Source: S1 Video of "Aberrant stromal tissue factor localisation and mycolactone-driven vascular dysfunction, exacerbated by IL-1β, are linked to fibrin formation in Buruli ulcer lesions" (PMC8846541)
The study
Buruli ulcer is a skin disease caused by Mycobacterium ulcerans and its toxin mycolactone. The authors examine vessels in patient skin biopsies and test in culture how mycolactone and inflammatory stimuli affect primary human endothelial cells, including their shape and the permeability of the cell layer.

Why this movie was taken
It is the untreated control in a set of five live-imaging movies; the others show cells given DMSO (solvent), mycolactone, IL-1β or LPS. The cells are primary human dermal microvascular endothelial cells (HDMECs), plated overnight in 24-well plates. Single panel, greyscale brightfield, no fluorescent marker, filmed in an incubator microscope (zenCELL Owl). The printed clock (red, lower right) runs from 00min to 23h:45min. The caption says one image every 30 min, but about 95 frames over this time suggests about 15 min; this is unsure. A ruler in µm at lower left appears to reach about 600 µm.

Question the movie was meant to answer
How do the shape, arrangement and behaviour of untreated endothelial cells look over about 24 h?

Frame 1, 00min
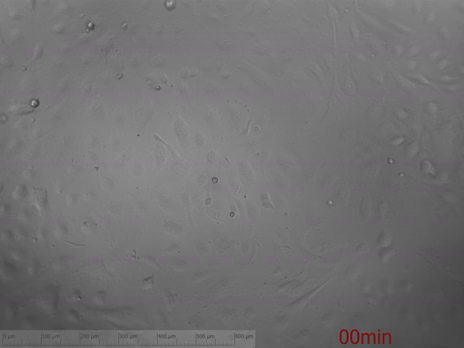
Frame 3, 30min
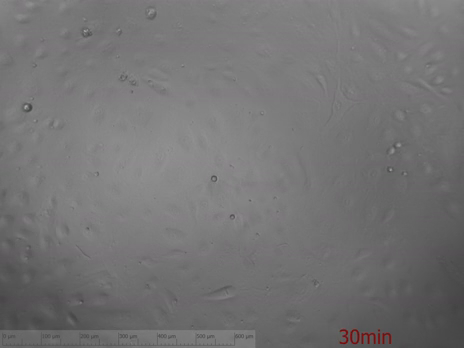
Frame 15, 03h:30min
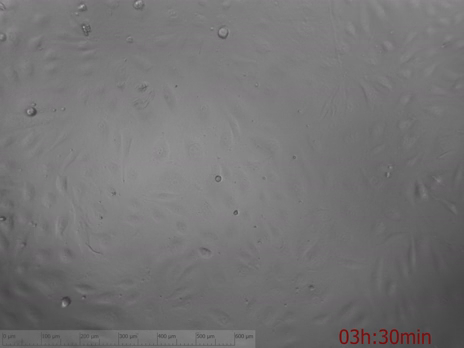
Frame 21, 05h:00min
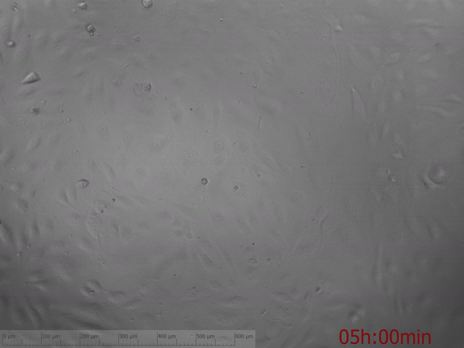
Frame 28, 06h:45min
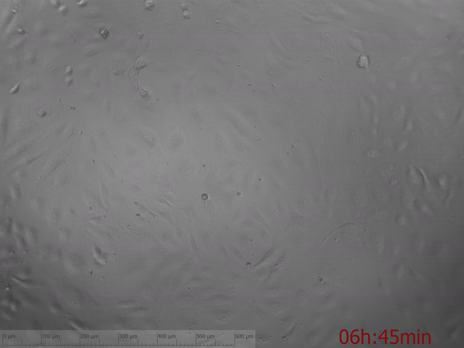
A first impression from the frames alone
A thin, slightly bent rod about 50 µm long turns through roughly half a circle, then vanishes beside a rounding cell. Seen: a sharp line, much narrower than the spindle cells, lies nearly flat at 00min, diagonal at 30min, nearly upright at 1h15 and nearly flat again at 2h. It lies diagonal at 3h15 to 4h. Its length and slight bend look similar in most sampled frames. At 4h30 it touches a domed, internally divided cell, and it is not identifiable at 5h. The notes do not mention it. Inference: the early turn keeps one sense, so a stiff fibre may be carried by a rotating or swirling cell surface. It would then be an accidental marker of cell rotation or traction. Alternatives are the edge or fold of a turning cell, a retraction fibre, or contaminating lint. Identity across all frames is inferred, and the line is faint at 2h30.

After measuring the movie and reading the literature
A stray thread turns on the cell layer
One hair-thin thread about 54 µm long keeps its length while turning through nearly half a circle over untreated vessel-lining cells, and similar thin objects turn in two of three other recordings, so it is most likely stray debris moved by cells.

The line is real: one object, traced in 15 of the first 17 frames at near-constant length. In the untreated endothelial layer this thin dark thread lies at lower left from the start. It measures 51-56 µm, with ends marked by eye, while its axis turns clockwise by about 156° in two hours. A separate line filter gives the same sweep but a small step back between the first two frames. Stage movement is too small to cause it.

Between 2h15 and 2h30 it is faint, then kinked. Later it has the same length but bows the other way. It bent, rolled over, or had its ends exchanged; the movie cannot decide, and a total near 190° depends on that choice. At 4h15 a nearby cell rounds up, and by 4h30 it looks divided, with a line along its edge. That line may be the thread or cell outline. The thread is lost from view by about 5h15, for an unknown reason.

A foreign fibre fits the length, free ends and sharpness better than a cell process. Similar objects turn in two of three other recordings. A rod in the mycolactone file turns the other way and then back, though its measured length dips where it is faint; a thicker strand in the DMSO file turns and bends (by eye). I saw none in LPS, but the automatic search was weak. The objects are most simply debris moved by cells. Their composition, their attachment and the force on them are untested.

The reader's rotation marker is only partly upheld. The thread's net turn and its net path around one cell body are both near 200°, but at different times: first it turns with little orbiting, then it moves round the cell with no net turn. It is therefore not fixed to a rigidly turning cell. A neighbouring cell hardly moved, so a general swirl is unlikely, although optical flow was not computed.

The source passages read describe cell shape only, and Fig 5D shows endpoints. The nearest opened paper shows beads turning on isolated Caco-2 cells (PMC12387757); fibre-bearing cells that divide are also known (PMC6549298). What is left is one small new example in endothelium.

A more useful side finding: the videos labelled mycolactone and IL-1β are the same recording. 25 of 95 frames are identical, and five sampled frames correlate at 0.97-1.00. Fig 5D shows different images for the two, so a misplaced file is likely. The printed clocks run in 15 min steps, not the stated 30.

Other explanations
1. Cell edge, fold or retraction fibre: about 18%. For: the line meets faint cell margins in f7, f8 and f11, and other lines here (main f50-60) are cell edges. Against: near-constant length through the turn, two free ends, persistence for 4 h, similar rod in another well.
2. Two different lines before and after f10-11: about 10%. For: f10-11 unclear, bow flips. Against: same length and thickness, nearby position. Within f1-9 this is under 3%.
3. One cell's surface turning and carrying the rod in f1-9: about 25% (a mechanism, so it can be true together with a foreign fibre). For: one sense of turning, speed of the order published for dorsal beads. Against: own turn and orbit out of step.
4. Free rod moved by medium: about 5%. Against: smooth turn for 2 h and confinement within about 30 px.
5. Stage drift: excluded for the turn. Video compression may explain part of the fading.
6. Uptake by the dividing cell as the reason for disappearance: about 20%. Hiding by daughter edges, tilt or loss fit equally.

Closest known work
Nearest: PMC12387757 (opened): isolated Caco-2 cells. Nucleus and cytoplasm turn clockwise at about 50°/h, beads stuck on the dorsal membrane turn too, and rotation lasts until division. Same: an inert object moves round over hours on a cell, at a rate of the same order as 78°/h here. Different: deliberate beads, isolated epithelial cells, many cells, one handedness; here one accidental thread, crowded endothelium, and turning both ways in another well. What is left as new: only a thread's own angle in an endothelial layer, n = 1 here.

PMC6549298 (opened): macrophages with labelled asbestos; cells holding fibres divide, and fibres over 10 µm can prevent daughter separation. Same: a long fibre and a dividing cell. Different: identified fibre, proven uptake, no rotation analysis in the passages read.

PMC6364505 (opened): Dictyostelium cells move microcargo, including objects of 100-250 µm. Same: motile cells displace passive objects. Different: amoebae; no rod-orientation analysis in the passages read.

Not opened, abstracts only: PMC1592113 (adherent cells take up 20 µm nickel nanowires), PMC6527183 (endothelial cell chirality on micropatterns), PMC4859537 (HUVEC internalise particles).

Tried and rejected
Stage drift as cause of the turn (2 px or less on each axis per frame).

Rigid co-rotation with the companion cell over the whole path (own turn and orbit out of step).

A collective swirl: the neighbouring cell body hardly moved in f1-9 (by eye, no optical flow computed).

Reappearance after f21: two collinear pieces near a round cell in f26-27 are together longer than the rod (by eye), so not accepted.

Automatic line linking recovered the rod in only 6 linked detections between f12 and f20, missed f1-9 as a leading track, and returned many cell edges. It is weak evidence for absence, including in LPS. An LPS candidate at f59-61 lasted about 3 frames as part of a cell outline. The first automatic track of the mycolactone rod jumped to other lines and was discarded, then redone from a new seed.

